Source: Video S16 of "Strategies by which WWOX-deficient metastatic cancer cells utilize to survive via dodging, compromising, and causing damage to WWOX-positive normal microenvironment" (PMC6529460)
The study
The authors ask how the tumor suppressor WWOX affects the way cells migrate and respond to other cells. Two cell populations are seeded in the two reservoirs of a culture-insert, the insert is removed to leave a gap of about 500 µm, and both sides are filmed by time-lapse microscopy.

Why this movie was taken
It tests part of the WWOX protein. Human breast cancer MDA-MB-231 cells, which lack WWOX, express its N-terminus; the text describes a stable EGFP-WW1/2 construct (N-terminal head plus two WW domains). The caption names mouse L929 fibroblasts (WWOX-positive) as the partner, whereas the main text describes parental MDA-MB-231 in a related experiment. In the companion movies MDA-MB-231 is on the left and L929 on the right; this is probably so here. The image looks like bright field merged with fluorescence: green is probably the EGFP fusion; the red dye is not stated for this movie. Companion movies were taken at one frame per 10 min; interval and scale are not given here.

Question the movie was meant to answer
How do the cells on each side move and behave over time, including if they come close to each other?

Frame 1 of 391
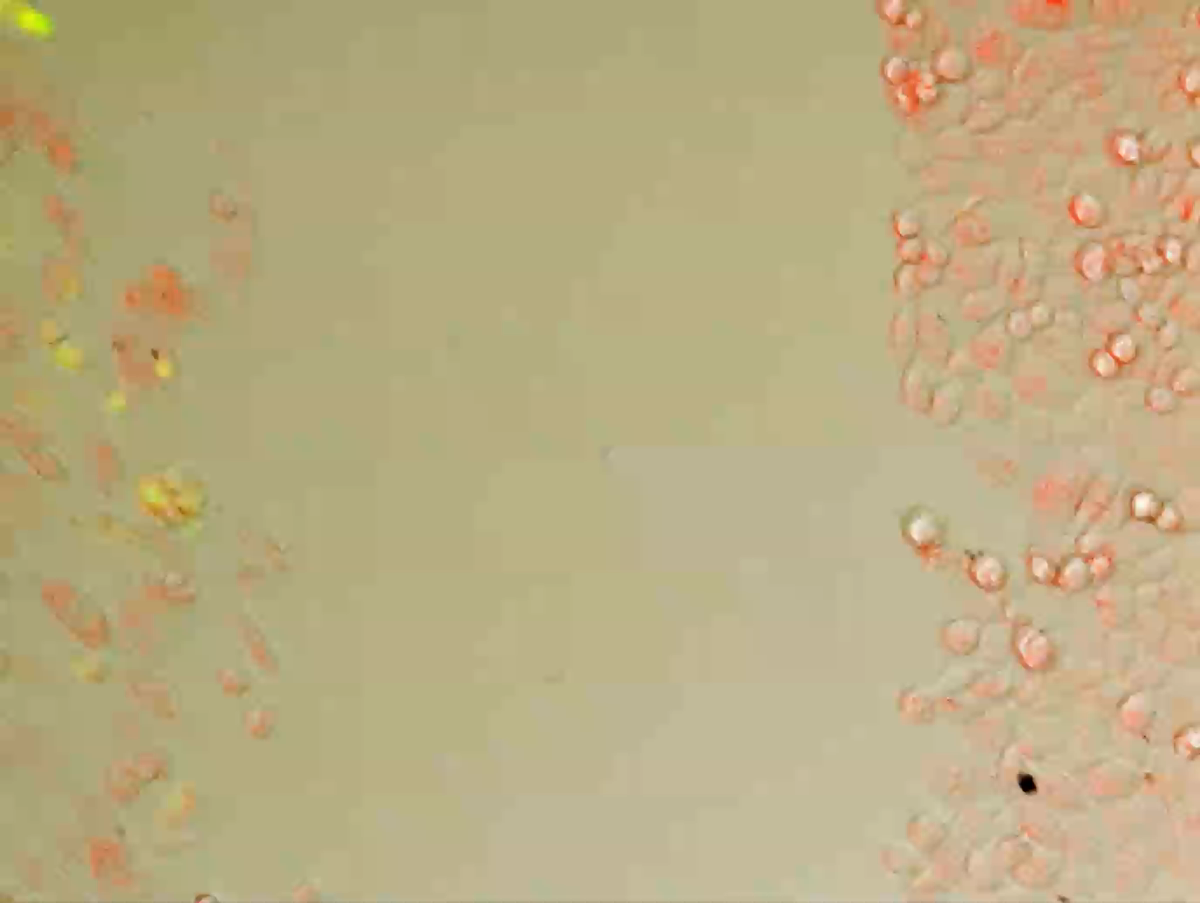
Two cell populations face each other across a cell-free gap just after the barrier between them was removed, and neither has yet moved into it. The sparser side is probably the MDA-MB-231 breast cancer cells: they lie separately, several are spindle-shaped, and only this side contains cells with clear EGFP signal, the likely mark of the WWOX N-terminal/WW1/2 fusion. That signal is strong in a few cells and weak or undetectable in most, so expression seems uneven even though the line is described as stable. The dense side, probably WWOX-positive L929 fibroblasts, forms a crowded sheet whose straight margin still follows the insert wall, with a looser patch along it. Its bright, round cells may be dividing, loosely attached or dying; one frame cannot tell. The second dye appears on both sides, so it does not identify a population by itself.

Cells at a free edge normally lose contact restraint on that side, extend actin-driven lamellipodia and crawl into the space. Mesenchymal cells such as MDA-MB-231 tend to go individually, while crowding can push a dense sheet outward. WW domains bind proline-rich partner proteins, so the experiment asks whether this WWOX fragment alone changes how cancer cells migrate and whether they mix with, stop at or retreat from the opposing cells.

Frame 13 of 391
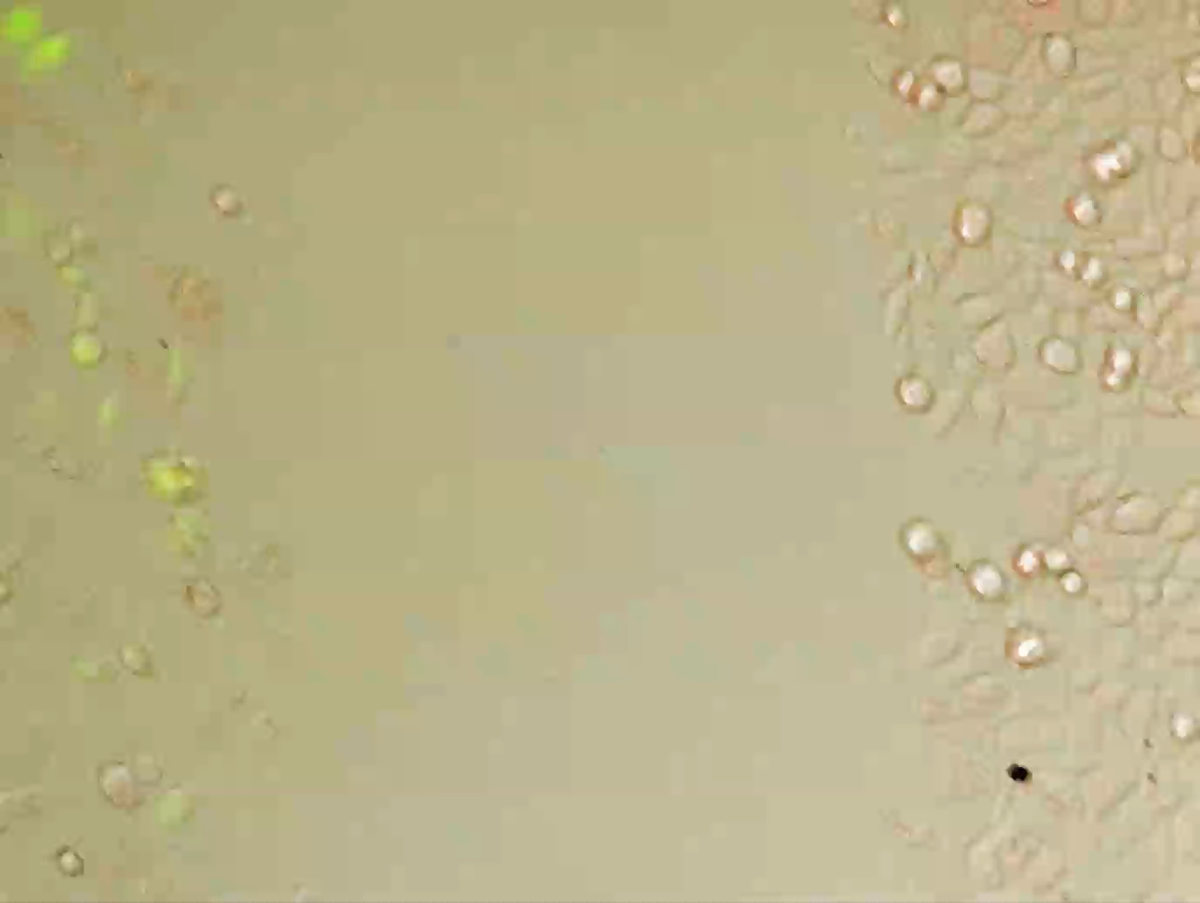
The dense sheet, probably L929, is starting to become motile at its free edge, while the cancer-cell side has made no clear net advance. Several round cells on the sheet's margin have flattened and elongated, its straight edge has become ragged, and a few cells reach slightly into the gap. This fits renewed adhesion and actin-driven spreading once the barrier is gone. Cells also extend into the looser patch. At least one margin cell did the reverse, going from flat to round and bright, probably to enter mitosis, though detachment is possible; no division of it is visible yet.

Opposite, EGFP-positive cells shift locally and some are round, but the foremost cells stay near their starting line. The second dye fades on both sides, more likely by bleaching or dye loss than a WWOX response. EGFP persists and now shows in more cells, probably unmasked by this fading rather than newly expressed. The image refresh at this frame makes the changes look more sudden than they were.

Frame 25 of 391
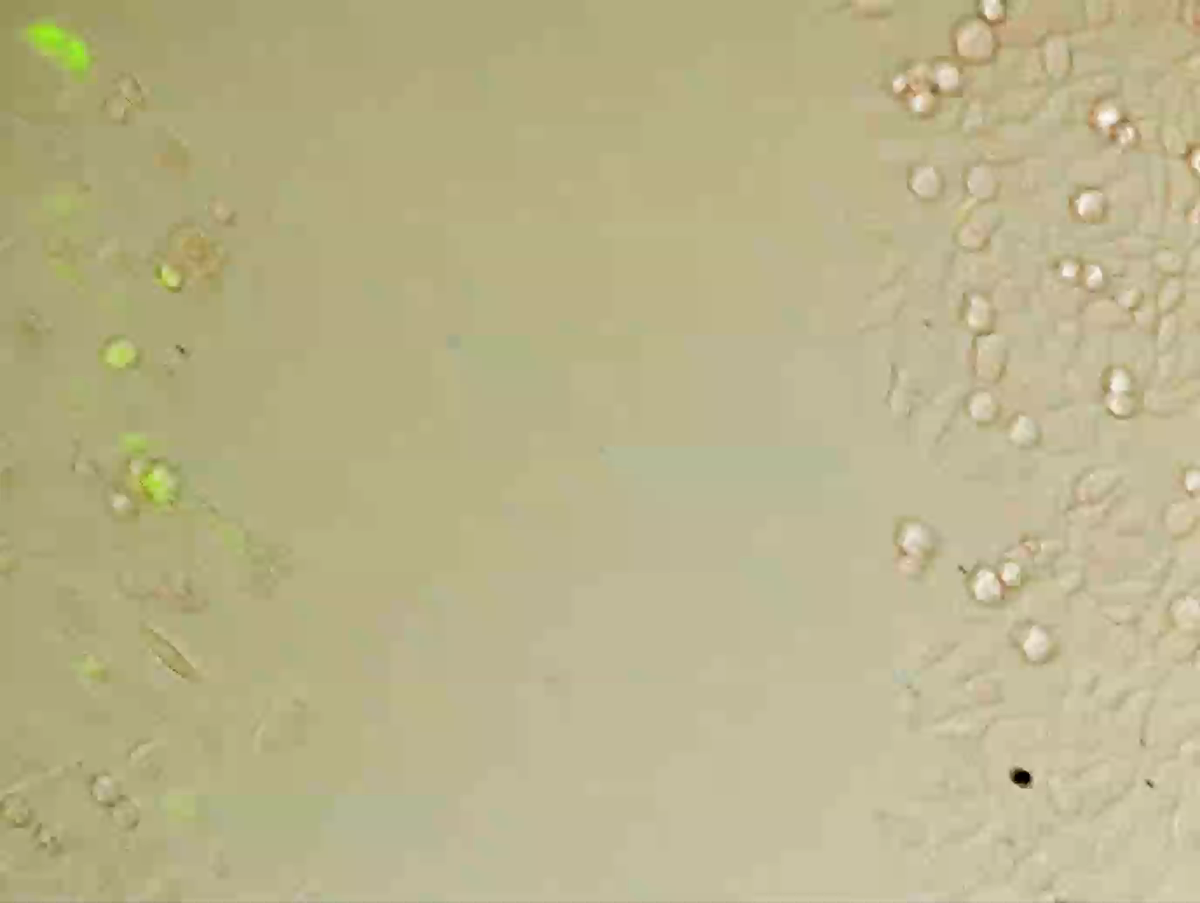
The dense sheet, probably L929, is proliferating at and just behind its free edge, but it has gained very little ground. At least three round cells there each become a pair of touching cells, and the daughters then flatten back among their neighbours. One is a round cell on the margin itself, which supports reading such rounding as mitotic: the cell loosens its adhesions to divide, then its daughters respread. Other flat cells have since rounded, probably the next to divide. Several bright clusters stay round without resolving, so they are more likely loosely attached or dying.

Opposite, the probable MDA-MB-231 cells remodel individually. One round cell becomes a spindle. A flat, weakly EGFP-positive cell that lay just below the bright EGFP cluster has stretched into a thin band toward a granular, unlabelled neighbour at the front, so a fragment-carrying cell is beginning to extend into the gap. Another EGFP cell contracts and moves along the edge, and a large round cell deeper in gives way to smaller ones, possibly by division. Most of these movements are not yet directed across the gap, and the populations remain too far apart to touch.

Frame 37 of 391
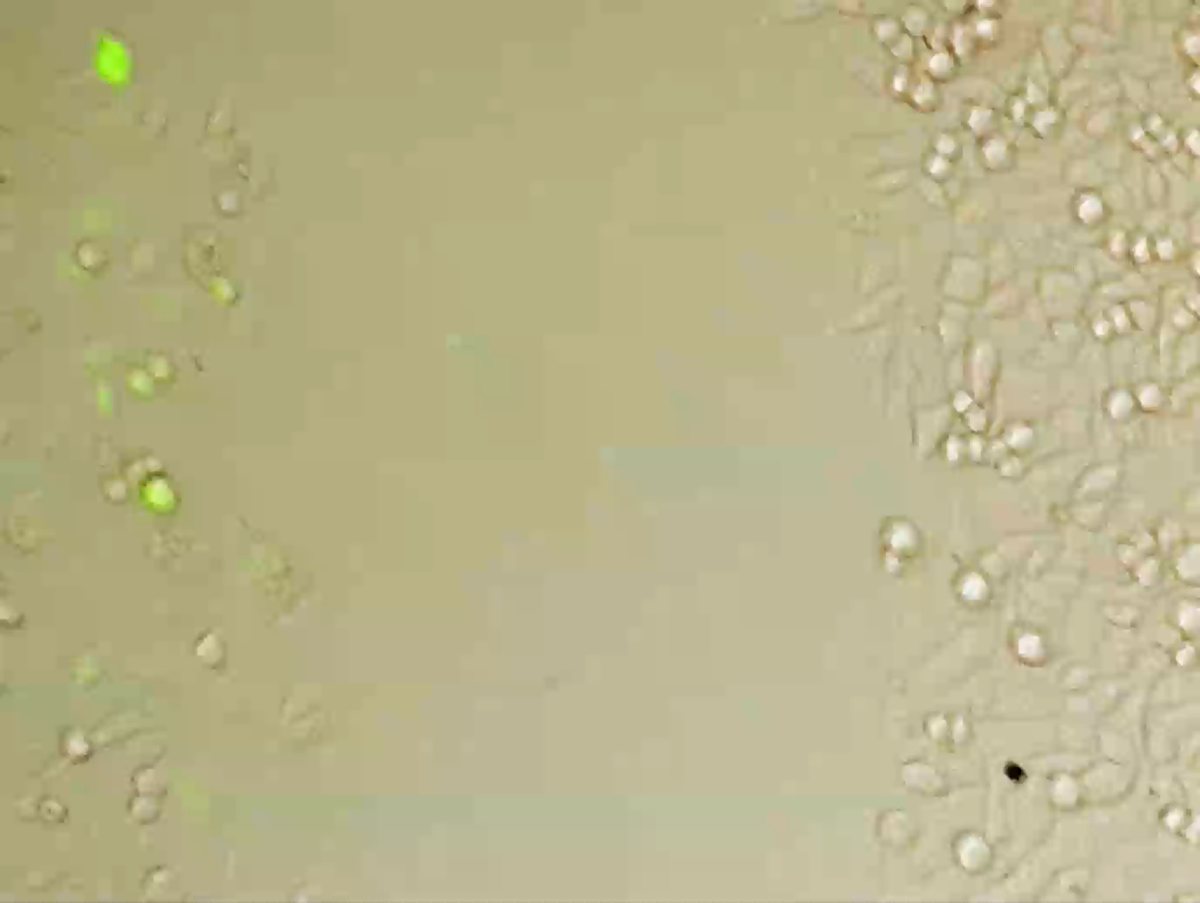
The dense sheet, probably L929, is mostly putting its activity into division rather than migration. Several round cells near its edge split into touching daughters. Two flat cells farther along the margin rounded up early in this interval, and a daughter pair now lies where one of them was, which strengthens the mitotic reading. Many daughters have not yet respread, so round cells accumulate in clusters. Three bright cells near the edge have stayed round throughout without dividing and are more likely loosely attached or dying. A few margin cells reach slightly farther, but the front hardly advances.

Opposite, an EGFP-positive round cell also divides into two fluorescent daughters, so carrying the WWOX fragment does not preclude division in that cell. The brightest EGFP cell crawls toward the gap while shortening from elongated to compact. The weakly EGFP-positive cell that had stretched away from the cluster clears it completely and settles beside its granular neighbour at the front, as if it had protruded, moved its body forward and released its rear. A nearby spindle cell rounds, perhaps to divide. One fragment-carrying cell has thus taken a complete step forward, still far from contact.

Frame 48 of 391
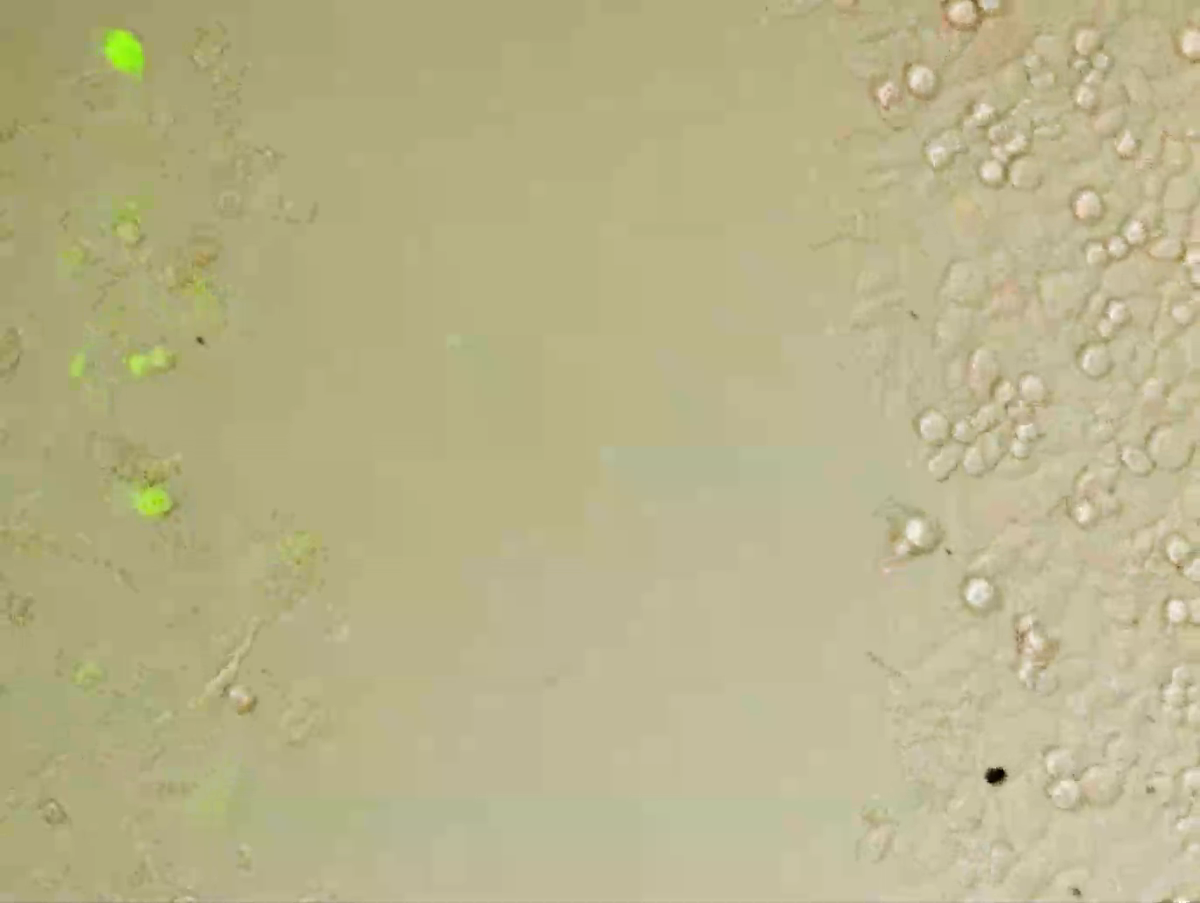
The dense sheet, probably L929, is still turning over rather than closing the gap. Near the edge, one daughter pair flattens back among its neighbours early in this interval, and many round cells farther along disperse or respread. In the edge cluster, a cell balloons into a large sphere and then gives way to smaller cells, consistent with mitosis. Of the three persistently round cells, one breaks into irregular lobes, which supports death by apoptosis-like blebbing. Another becomes lobed with a skirt, which could be respreading or deterioration, and the third is unchanged.

Opposite, several probable MDA-MB-231 cells become hard to see; compression hides thin, faint cells here, so this says nothing firm about how strongly they adhere. One round cell stretches into a spindle whose process reaches the weakly EGFP-positive flat cell at the front, while a round cell settles beside its rear. That front cell edges a little farther into the gap, and so do a few flat cells higher up. The brightest EGFP cell barely moves, and the EGFP daughters remain a round pair. The populations are still far apart.

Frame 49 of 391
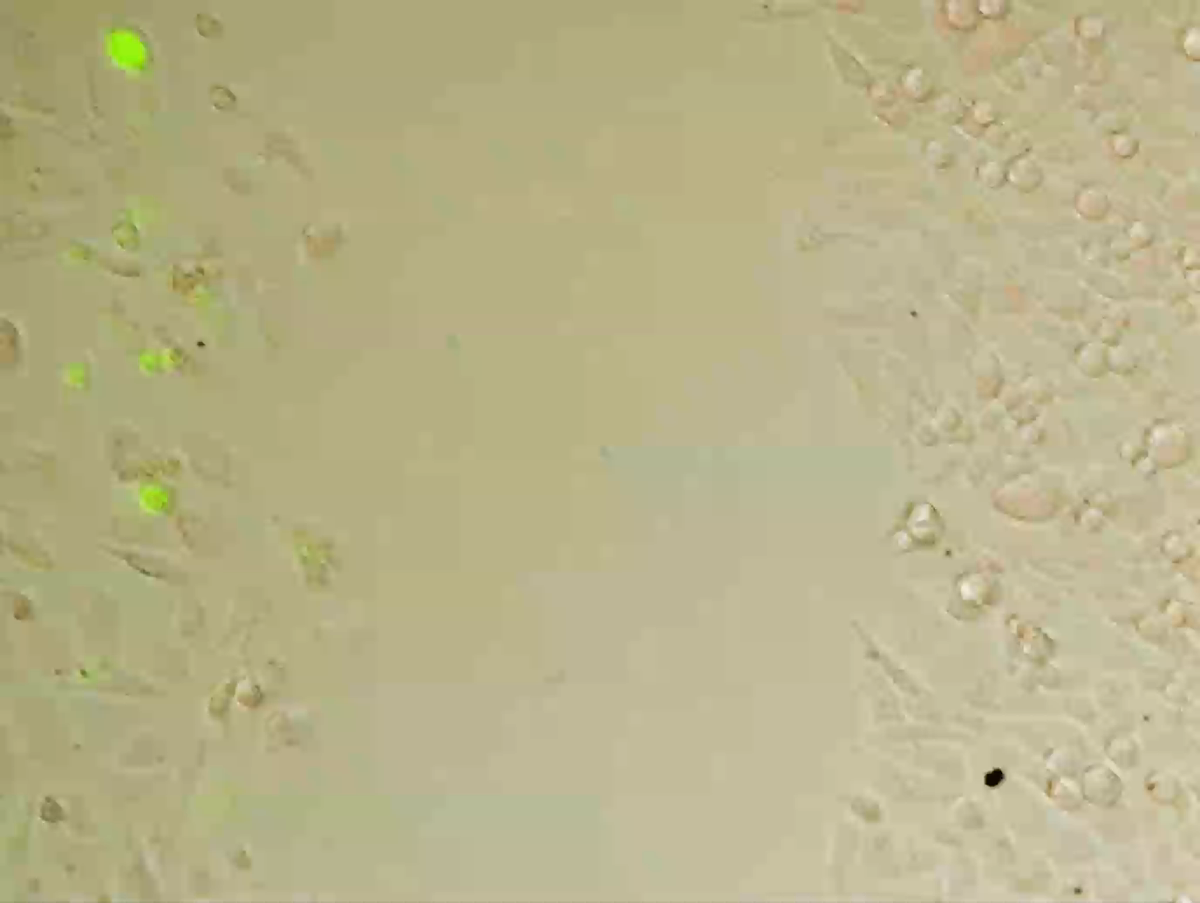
The dense sheet, probably L929, is shifting from round, dividing cells toward spread, migratory ones. Many edge cells are now elongated, with long processes angled into the gap, and the foremost lie roughly a tenth of the original gap width ahead of the starting edge. This shape suggests renewed adhesion and front-rear polarity, probably driven by actin and Rho-family GTPases. The image refresh here reveals changes built up over preceding frames, so this was not a sudden response. Round clusters thin out, consistent with daughters respreading. Of the persistent round cells, the lobed one stays lobed and another now has a flat rim, so it may still be alive and attaching; the blebbed one remains irregular.

Opposite, flat, spindle-shaped cells reappear in detail, so the probable MDA-MB-231 cells are attached and polarized. The long spindle is gone and two compact cells lie there, probably after it retracted. One unlabelled cell sits farther into the gap, and the weakly EGFP-positive front cell has also gained ground, but the brightest EGFP cells hardly move. The populations remain well apart.

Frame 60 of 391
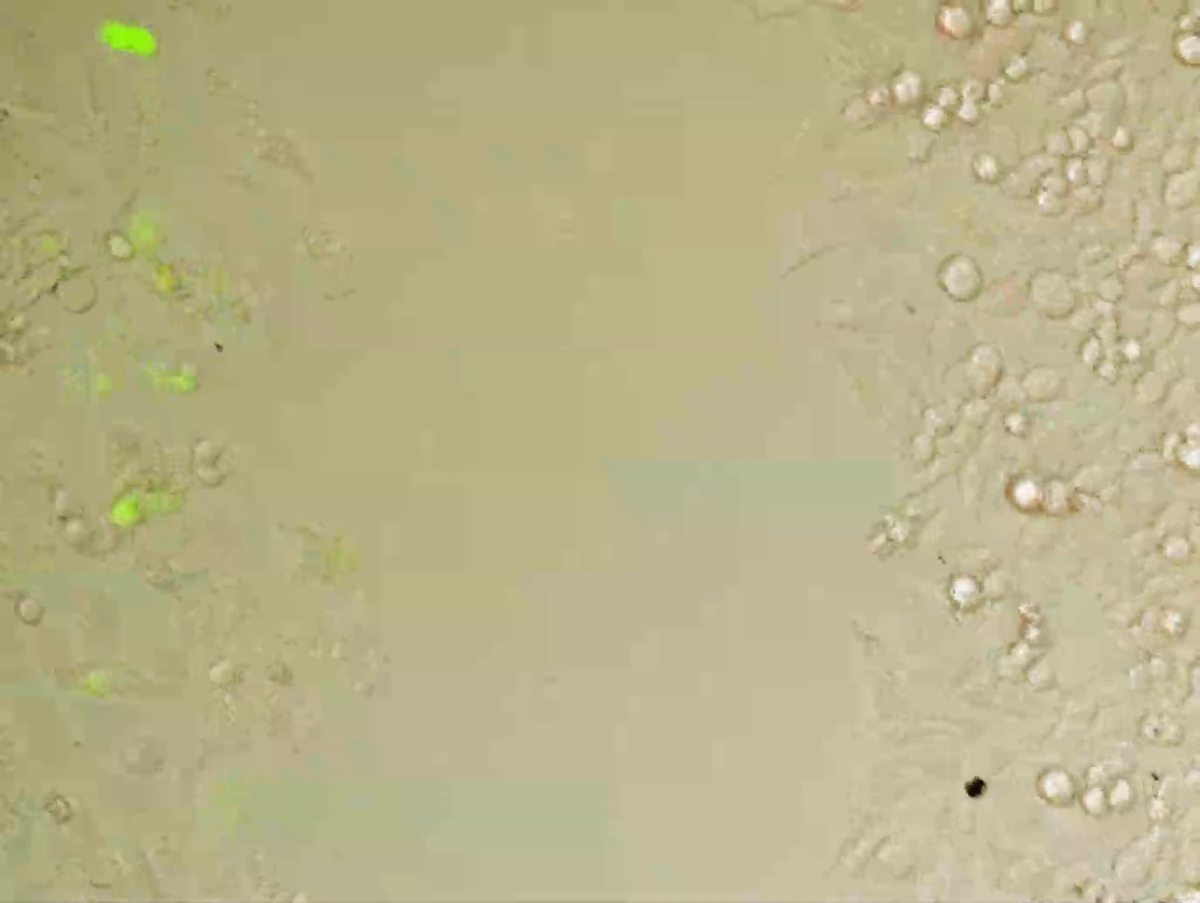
The dense sheet, probably L929, is again spending much of its activity on cell division, so the last note's shift toward migration was not sustained: its margin gains almost no ground. A large, oval, dye-marked cell behind the edge rounds into a sphere early on, holds that shape, then gives way late to smaller touching bodies. This fits mitotic rounding and cleavage, although the uneven products could mean abnormal division or fragmentation. Other large cells round up, and some break into smaller groups. Of the persistently round cells, the lobed one becomes jagged and collapses while the blebbed one draws out into a chain of fragments, both favouring death. The third becomes lobed, then rounds again, so its fate is open.

Opposite, several unlabelled, probably MDA-MB-231 cells also round up, and one appears to become a pair. The brightest EGFP cell lengthens almost in place. Another EGFP cell extends a weaker, flatter lobe beside its round body, perhaps respreading. Neither population crosses or makes contact; fine margin detail is blurred by compression.

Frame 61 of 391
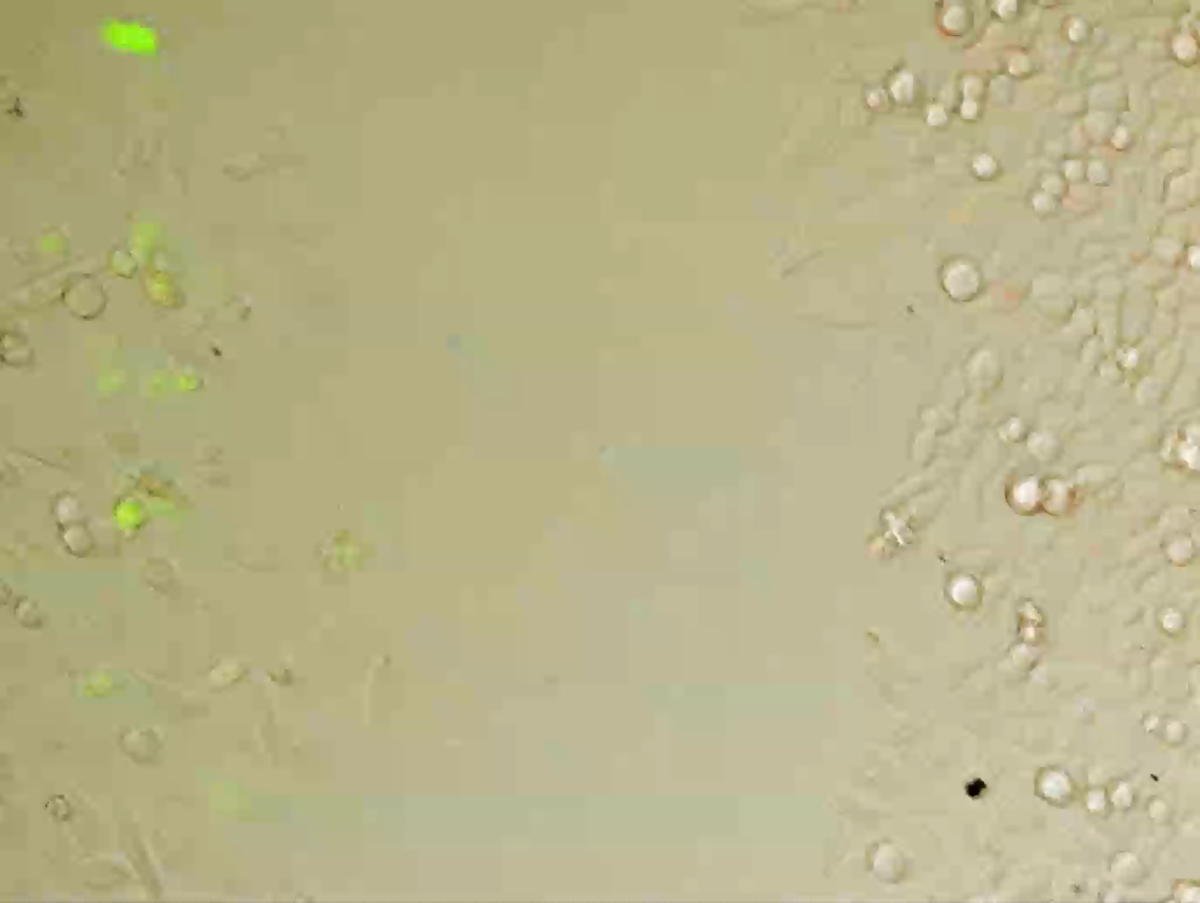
Both populations remain in local turnover rather than closing the gap. This frame's image refresh uncovers changes accumulated earlier, so little of what is new happened in one step. In the dense sheet, probably L929, the dye-marked sphere behind the edge is now two smooth, touching round cells, both dye-rimmed. That favours division over the fragmentation I left open. Of the long-rounded cells, the third is a smooth, intact sphere, still neither spread nor clearly dying, while the jagged and fragmented ones remain irregular, consistent with death. Thin processes still reach from the margin into the gap without a clear advance of the sheet.

Opposite, flat spindle cells, probably MDA-MB-231, become visible again, so these cells remain attached and polarized. A weakly EGFP-positive, multi-lobed flat cell lies ahead of most of its neighbours, perhaps exploring in several directions, so the WWOX fragment does not prevent spreading there. The brightest EGFP cell has barely moved, and the populations remain far from contact.

